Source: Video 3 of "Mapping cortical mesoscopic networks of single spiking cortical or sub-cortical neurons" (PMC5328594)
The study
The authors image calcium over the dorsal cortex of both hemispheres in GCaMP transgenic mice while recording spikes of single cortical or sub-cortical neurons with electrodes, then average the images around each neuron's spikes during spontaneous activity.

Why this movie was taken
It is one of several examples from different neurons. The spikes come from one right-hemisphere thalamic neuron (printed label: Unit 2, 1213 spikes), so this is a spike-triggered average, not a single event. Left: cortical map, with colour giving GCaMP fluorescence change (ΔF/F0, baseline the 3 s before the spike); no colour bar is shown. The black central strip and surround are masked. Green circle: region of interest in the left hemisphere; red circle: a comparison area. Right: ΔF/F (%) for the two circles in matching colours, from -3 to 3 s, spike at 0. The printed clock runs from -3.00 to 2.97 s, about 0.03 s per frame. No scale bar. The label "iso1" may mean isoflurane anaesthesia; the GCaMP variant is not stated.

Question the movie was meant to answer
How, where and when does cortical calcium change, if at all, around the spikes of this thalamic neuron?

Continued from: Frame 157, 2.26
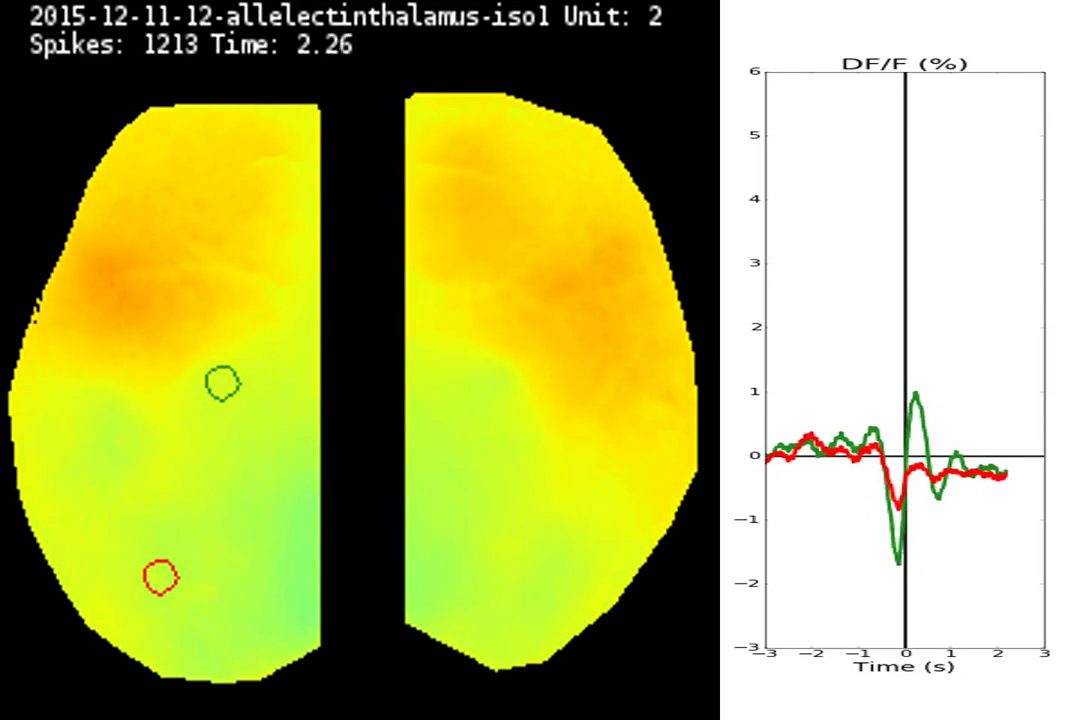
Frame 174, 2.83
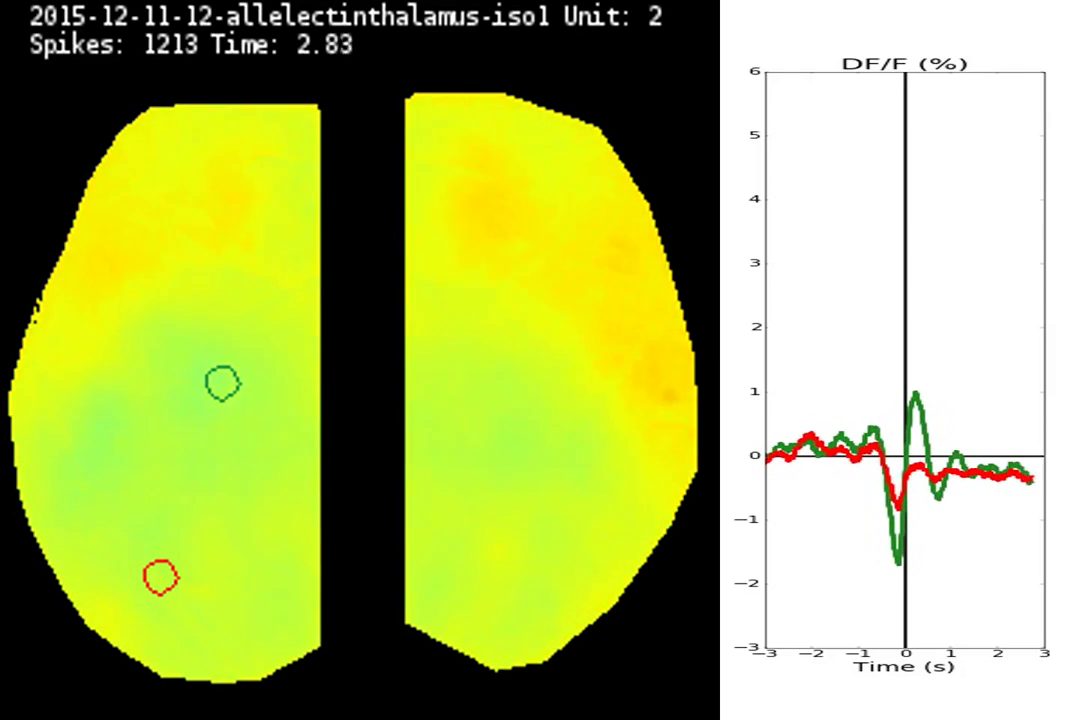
The cortex makes one more weak, shared rise and fall on both sides. Retrosplenial cortex climbs out of its trough by 2.46 s and briefly rises slightly above its neighbours beside the midline, while frontolateral cortex, probably motor and orofacial somatosensory, crests around the same time. Calcium then falls broadly from 2.53 s. Frontolateral activity fades last, leaving small remnants by 2.83 s that are stronger on the right. The left lateral patch reappears as a low and merges with a new central low around 2.73 s. The region of interest rises to about -0.1%, then slips to -0.4%, close to the comparison area.

Neurons across regions probably fire a little more together, then less. Retrosplenial and frontolateral cortex now rise together, which weakens my suggestion that they oppose each other. A 0.85 s cycle would predict a central peak near 2.8 s, but central cortex is low, so any spike-locked rhythm has probably dissolved into residual spontaneous activity. Both traces ending below baseline fits slow drift, blood volume or lowered firing.

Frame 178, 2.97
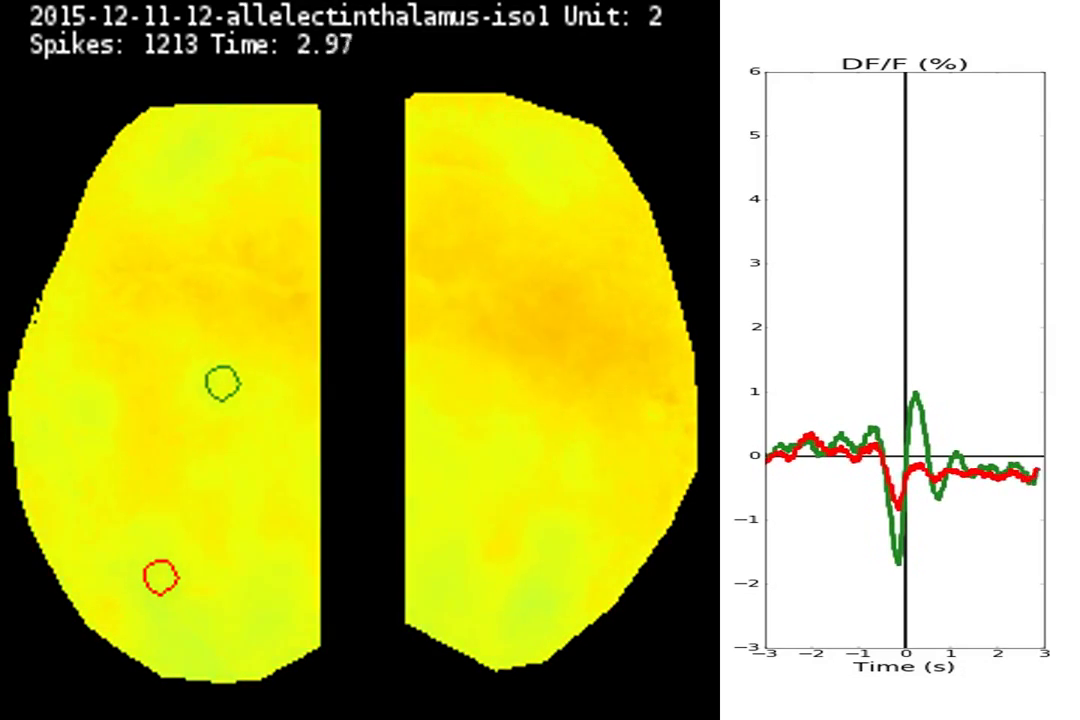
The cortex regains calcium broadly on both sides in the last 0.13 s, with a new sensorimotor band replacing the frontolateral remnants. The central low fills in, fastest by 2.87 s. Activity regrows from the remnants and settles by 2.97 s into a band just ahead of the region of interest, stronger on the right, while far frontal cortex dims. Posterior visual cortex keeps a few low patches. The comparison area turns up to about -0.2%, with the region of interest near -0.4%, though its trace may trail the map.

Probably many neurons fire slightly more under shared input. A rise this widespread could also be slow drift or an end-of-window processing effect, and its size, about 0.1%, matches residual spontaneous activity.

Across the movie, the clear spike-locked event is the bilateral dip before the spike, the central peak about 0.27 s after it and the shallower second trough. Since the dip itself lowers the pre-spike baseline, the late level, about 0.4% under that before the dip in the region of interest, is a real net decrease. That suggests this thalamic neuron tends to fire as cortex leaves a shared quiet state. The central rise is equal and simultaneous on both sides, so the sharper right focus alone does not show that it drives cortex.

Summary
Thalamic relay neurons excite cortex, cortex projects back, and callosal axons couple the hemispheres; GCaMP reports pooled cortical calcium, lagging firing. In this average of 1213 spikes, cortex fluctuated weakly from -3 s, by tenths of a percent. From about -0.5 s, calcium fell on both sides, deepest in retrosplenial cortex and on the left, and the left region of interest reached about -1.7%. Nearly all territories turned upward together after -0.10 s; left lateral cortex had stopped falling slightly earlier. Central cortex, probably limb or trunk somatosensory, then formed mirrored foci that peaked at 0.27 s, higher and more compact on the right, with the region of interest at about 1.0%. A shallower central trough followed near 0.76 s (-0.7%), then a weak rebound, led by retrosplenial cortex, that reached baseline near 1.15 s. Later changes resembled residual spontaneous activity, with the region of interest about 0.4% below its level before the dip. Probably many neurons fell silent together, then fired together, as in down and up states, and this thalamic neuron fired near the transition. Isoflurane bursts in rats likewise recruit both hemispheres, usually within 100 ms and often in mirrored sequence (PMC7835516), though anaesthesia here is only inferred from the label.

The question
Cortical calcium does change around the spikes, widely and on both sides. It dips before the spike, most in retrosplenial cortex (-0.10 s), and peaks afterwards in central cortex (0.27 s), followed by a smaller trough near 0.76 s. Posterior, probably visual, cortex joins the dip but barely the peak: the comparison area reaches -0.8% and then only about -0.15%. The movie answers where and when clearly for this neuron, although GCaMP lag blurs firing times, the plotted axis runs about 0.05 s ahead of the map clock, and regional names are inferred. It answers how only partly: recovery begins about 0.1 s before time zero on either clock, so the reference spike cannot start it. Averaging cannot separate thalamic drive, cortical drive and a shared rhythm; in other recordings, relay-cell bursts can precede the cortical up state by 20 to 50 ms (PMC3173871).

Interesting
1. The deepest dip and highest peak lie in different territories, retrosplenial and central. Silence and reactivation may therefore involve partly different circuits, although retrosplenial cortex also swings back strongly. The pattern is clear; the mechanism is uncertain. Test it with multisite cortical recordings during single events, correcting for blood absorption.

2. The right central focus, on the recorded neuron's side, peaks about 0.2% above the left and stands out sooner from its surroundings. Yet central calcium rises by the same 2.6% or so on both sides, with no measurable lag, because the left had dipped deeper. Same-side relay drive is therefore possible but not needed, and another right thalamic neuron in this study (Video 2) peaks more strongly on the left. I am confident in the equal rise, less in the cause of the difference in level and shape. Test it by comparing matched left thalamic neurons, separating bursts from single spikes, and silencing right thalamus or callosal axons.

3. Troughs are about 0.85 s apart, and retrosplenial cortex moves from last to reach baseline to first. This could be a damped slow rhythm with shifting regional phase, or one transition with an aftermath; confidence is low, as later cycles fade into fluctuations. Test it with single-event spectra, spike autocorrelograms, spike-shuffled averages and varied anaesthetic depth.

